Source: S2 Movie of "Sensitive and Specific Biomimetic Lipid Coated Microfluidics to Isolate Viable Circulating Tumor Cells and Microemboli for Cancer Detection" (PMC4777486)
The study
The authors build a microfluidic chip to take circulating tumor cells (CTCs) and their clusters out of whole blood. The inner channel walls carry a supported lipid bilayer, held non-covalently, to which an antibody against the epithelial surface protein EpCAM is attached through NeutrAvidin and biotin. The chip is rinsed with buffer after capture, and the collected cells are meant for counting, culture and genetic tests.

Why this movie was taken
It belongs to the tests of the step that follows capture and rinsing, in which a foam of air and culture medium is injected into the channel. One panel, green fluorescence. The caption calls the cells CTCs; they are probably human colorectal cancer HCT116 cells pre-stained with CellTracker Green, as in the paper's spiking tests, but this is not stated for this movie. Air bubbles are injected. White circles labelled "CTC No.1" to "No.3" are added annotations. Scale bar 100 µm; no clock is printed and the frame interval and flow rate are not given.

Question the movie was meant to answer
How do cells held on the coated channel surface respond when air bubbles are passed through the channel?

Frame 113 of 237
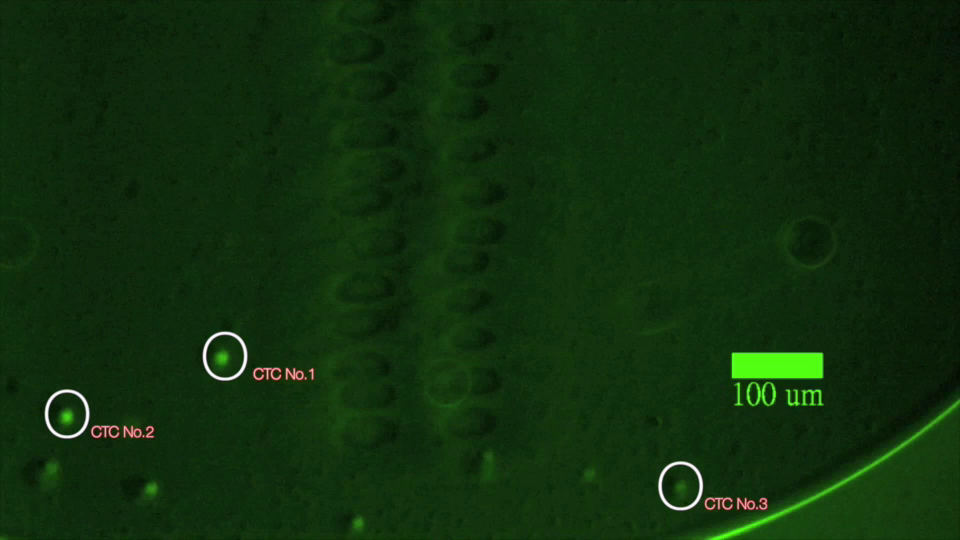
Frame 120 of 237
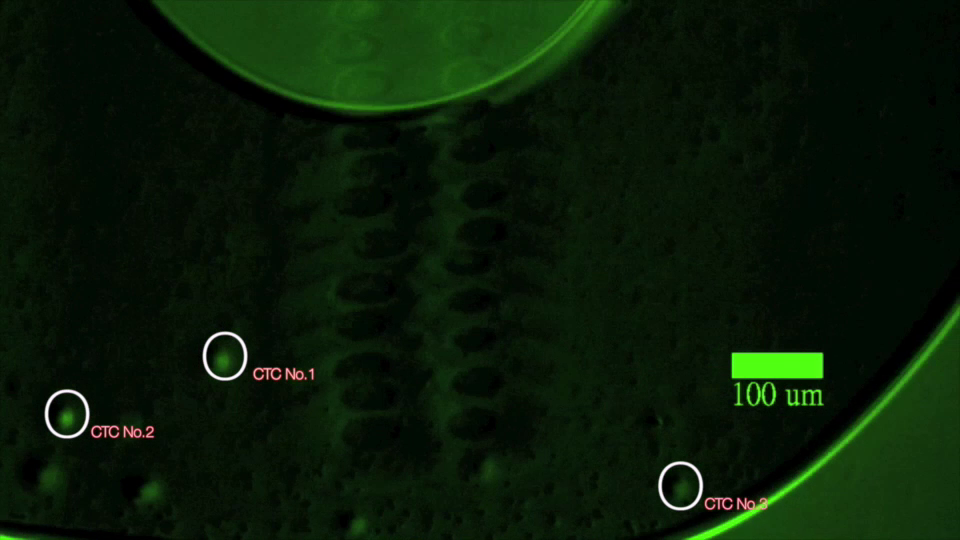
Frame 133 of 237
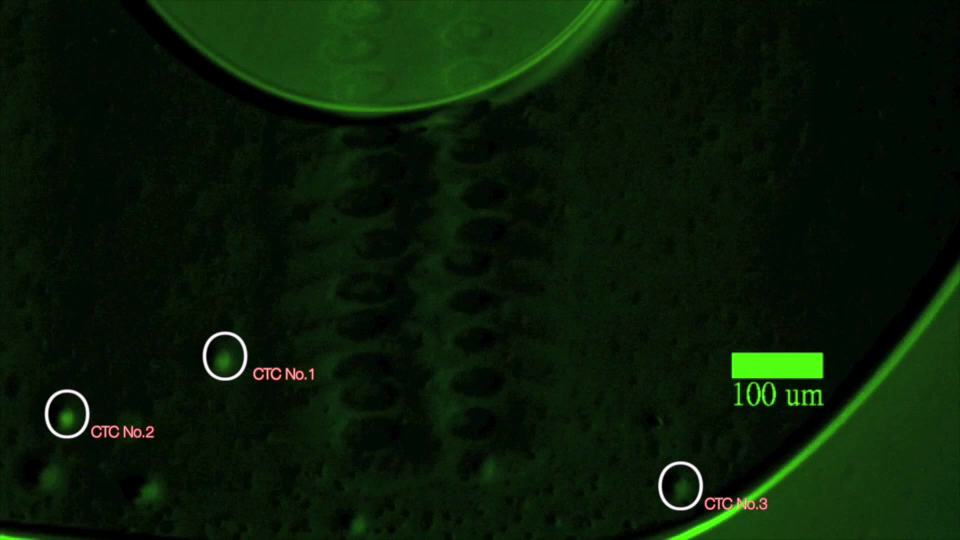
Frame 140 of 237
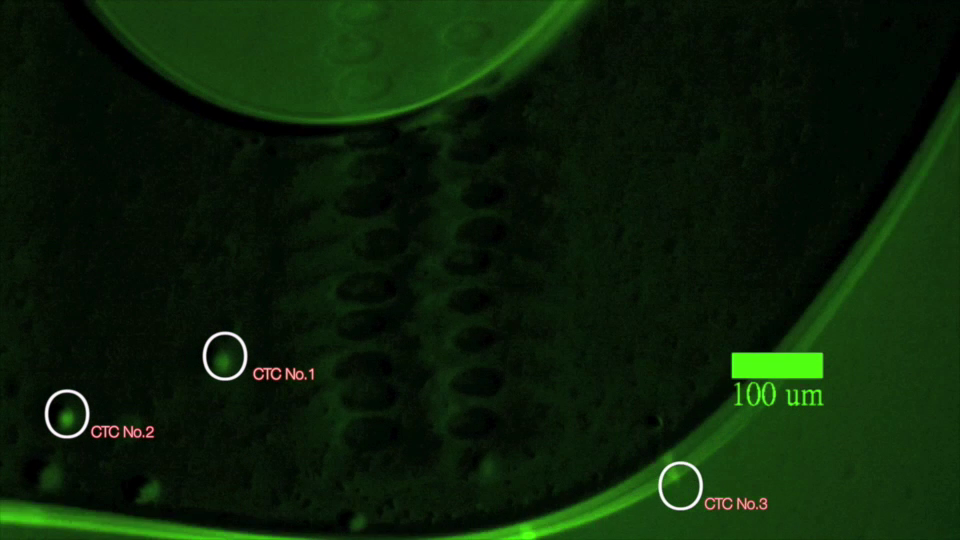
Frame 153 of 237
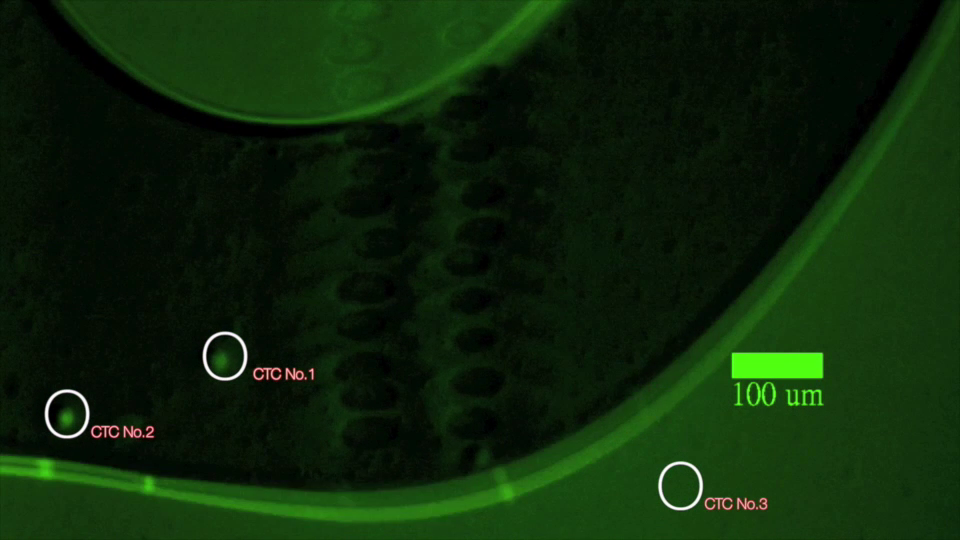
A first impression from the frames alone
The air front arrives fast and spares most cells; the slower trailing edge removes the rest. Seen: air covers nearly the whole view within about one or two real exposures, yet seven of eight bright cells keep their sites. The returning edge then advances in steps of tens of µm up to about 100 µm, and every bright cell it crosses leaves its site. Established: a fast air front leaves a liquid film on the wall, while a slow front can form a true moving contact line. Inference: the first front may have passed over a deposited film without gripping the cells, and release may need a slow, film-free contact line or prior thinning of the film. This would make interface speed and direction, not bubble contact as such, the controlling variable. Weakening of the bilayer during the air exposure is an alternative.

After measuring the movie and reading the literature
Cells leave with air's retreat, not arrival
In one event, air rushing over eight captured cells removed one and shifted two by about 12-14 µm, and the liquid edge that came back later removed the remaining seven of seven; the movie cannot say whether edge speed, direction, order or time in air is the cause.

What cannot be tested comes first: there is no clock, no film-thickness measure and no second event, and the paper's other movie has no air. The cause of release is therefore undecided.

What is seen is clear. The movie has one real exposure per 6.7 frames. Air covers the field within one of them: frame 107-113 is a double image of liquid and air. Of eight in-focus cells one vanishes, two slide 12-14 µm, and five move 4-5 µm, a size that may be partly optical. The liquid edge then comes back at 35-98 µm per exposure, and seven of seven remaining cells leave; at least four are seen on the moving edge. All eight sites are empty once liquid and brightness return. A dim ninth object, perhaps on the opposite wall, persists, so lost visibility is not the reason.

The reader's explanation is that a fast front leaves a film and spares cells, while a slow contact line grips them. It is reasonable: the air-covered wall keeps a fixed patchy texture like residual liquid, and a bubble experiment on bacteria describes a film followed by a scraping contact line. But speed changed together with order, direction, wetting sense and time in air. The returning edge also moves in jumps, since some exposures show two sharp edges with a plateau between, so its momentary speed is unknown. It is probably a retreat of the same air pocket rather than the rear of a passing bubble: air appears to come from the right, slid cells moved down, and the air later withdraws up and right. The arrival direction rests on a rough brightness gradient.

Some measurements go against the simple reading. CTC No.1 crept about 11 µm across the air-covered wall before the edge reached it, with the wall marks beside it fixed. A second cell, at (489,456), moved about 7 pixels just ahead of the edge, less certainly because that exposure is doubled. These meet, for at least one cell, the reader's own refuting condition of cells already loose in the film, and favour weakening or film drag during the air phase. CTC No.2 hardly moved before contact, so this is not general.

The paper reports foam release and draws a bubble edge peeling the bilayer, but I found no separation of arrival from retreat. The same foam also releases cells from nanofibres without a bilayer.

Verdict: a sound observation, 1 of 8 against 7 of 7, in one event, and a new instance of known film and contact-line physics. That edge speed controls release is untested.

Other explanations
(1) Order: first passage or time in air weakens the bilayer or bond, and any second interface finishes the job (about 35%). For: 1 of 8 lost and 2 of 8 slid on the first pass; CTC No.1 (and probably one more) moved before contact; the paper's own mechanism is bilayer disruption by air. Against: CTC No.2 hardly moved; cells were taken after about 4 to 9 exposures in air with no visible trend, although the shortest stay may already suffice.
(2) Returning liquid grips cells whatever its speed, because of wetting sense or direction (about 15% alone; may also contribute). Not separable: speed, sense, direction and order changed together.
(3) Artefact: brightness, refraction or repeated frames (about 5%). Against: with liquid back in frames 186-237, 8 of 8 sites are empty while the dim ninth object is still seen.

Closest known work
Nearest opened: PMC5460265. A long air bubble over P. aeruginosa leaves a film set by capillary number; when it thins and ruptures, its contact line scrapes cells along. Same: film first, later contact line moves cells. Differs: bacteria in matrix, no count of arriving front against returning edge, no bilayer. What is left as new is only that count, 1 of 8 against 7 of 7, for tumour cells on an antibody bilayer, in one event. Its reference list names Gomez-Suarez 2001 on bacterial detachment by air-liquid interfaces; I could not find or open it, so prior velocity work is not excluded.
PMC6379968 (opened): foam releases 74-90% of HCT116 from PLGA nanofibres without a bilayer; mechanism said to be not fully understood; no front/rear scoring in the passages read.
PMC7712398 (opened): protocol passing a bubble over A549 cells; notes cells may detach; no comparison of edges.
PMC4777486 (source, opened).

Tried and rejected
Registering the microstructure between liquid and air frames failed (contrast inverts), so optical shift on air's arrival could not be excluded for the 3-5 px moves. The first texture correlation was void because its control also gave 0.99. A second on one patch gave 0.45-0.54 within air against 0.08-0.32 in liquid or liquid-to-air pairs; other patches within air gave 0.36-0.95, shift 0.4 px or less. The first cell tracker locked on to printed circles and was replaced by masked and in-circle centroids. Absolute speeds and capillary number were not attempted: no clock. Searches for velocity-dependent detachment by air interfaces gave no direct match in the open collection.

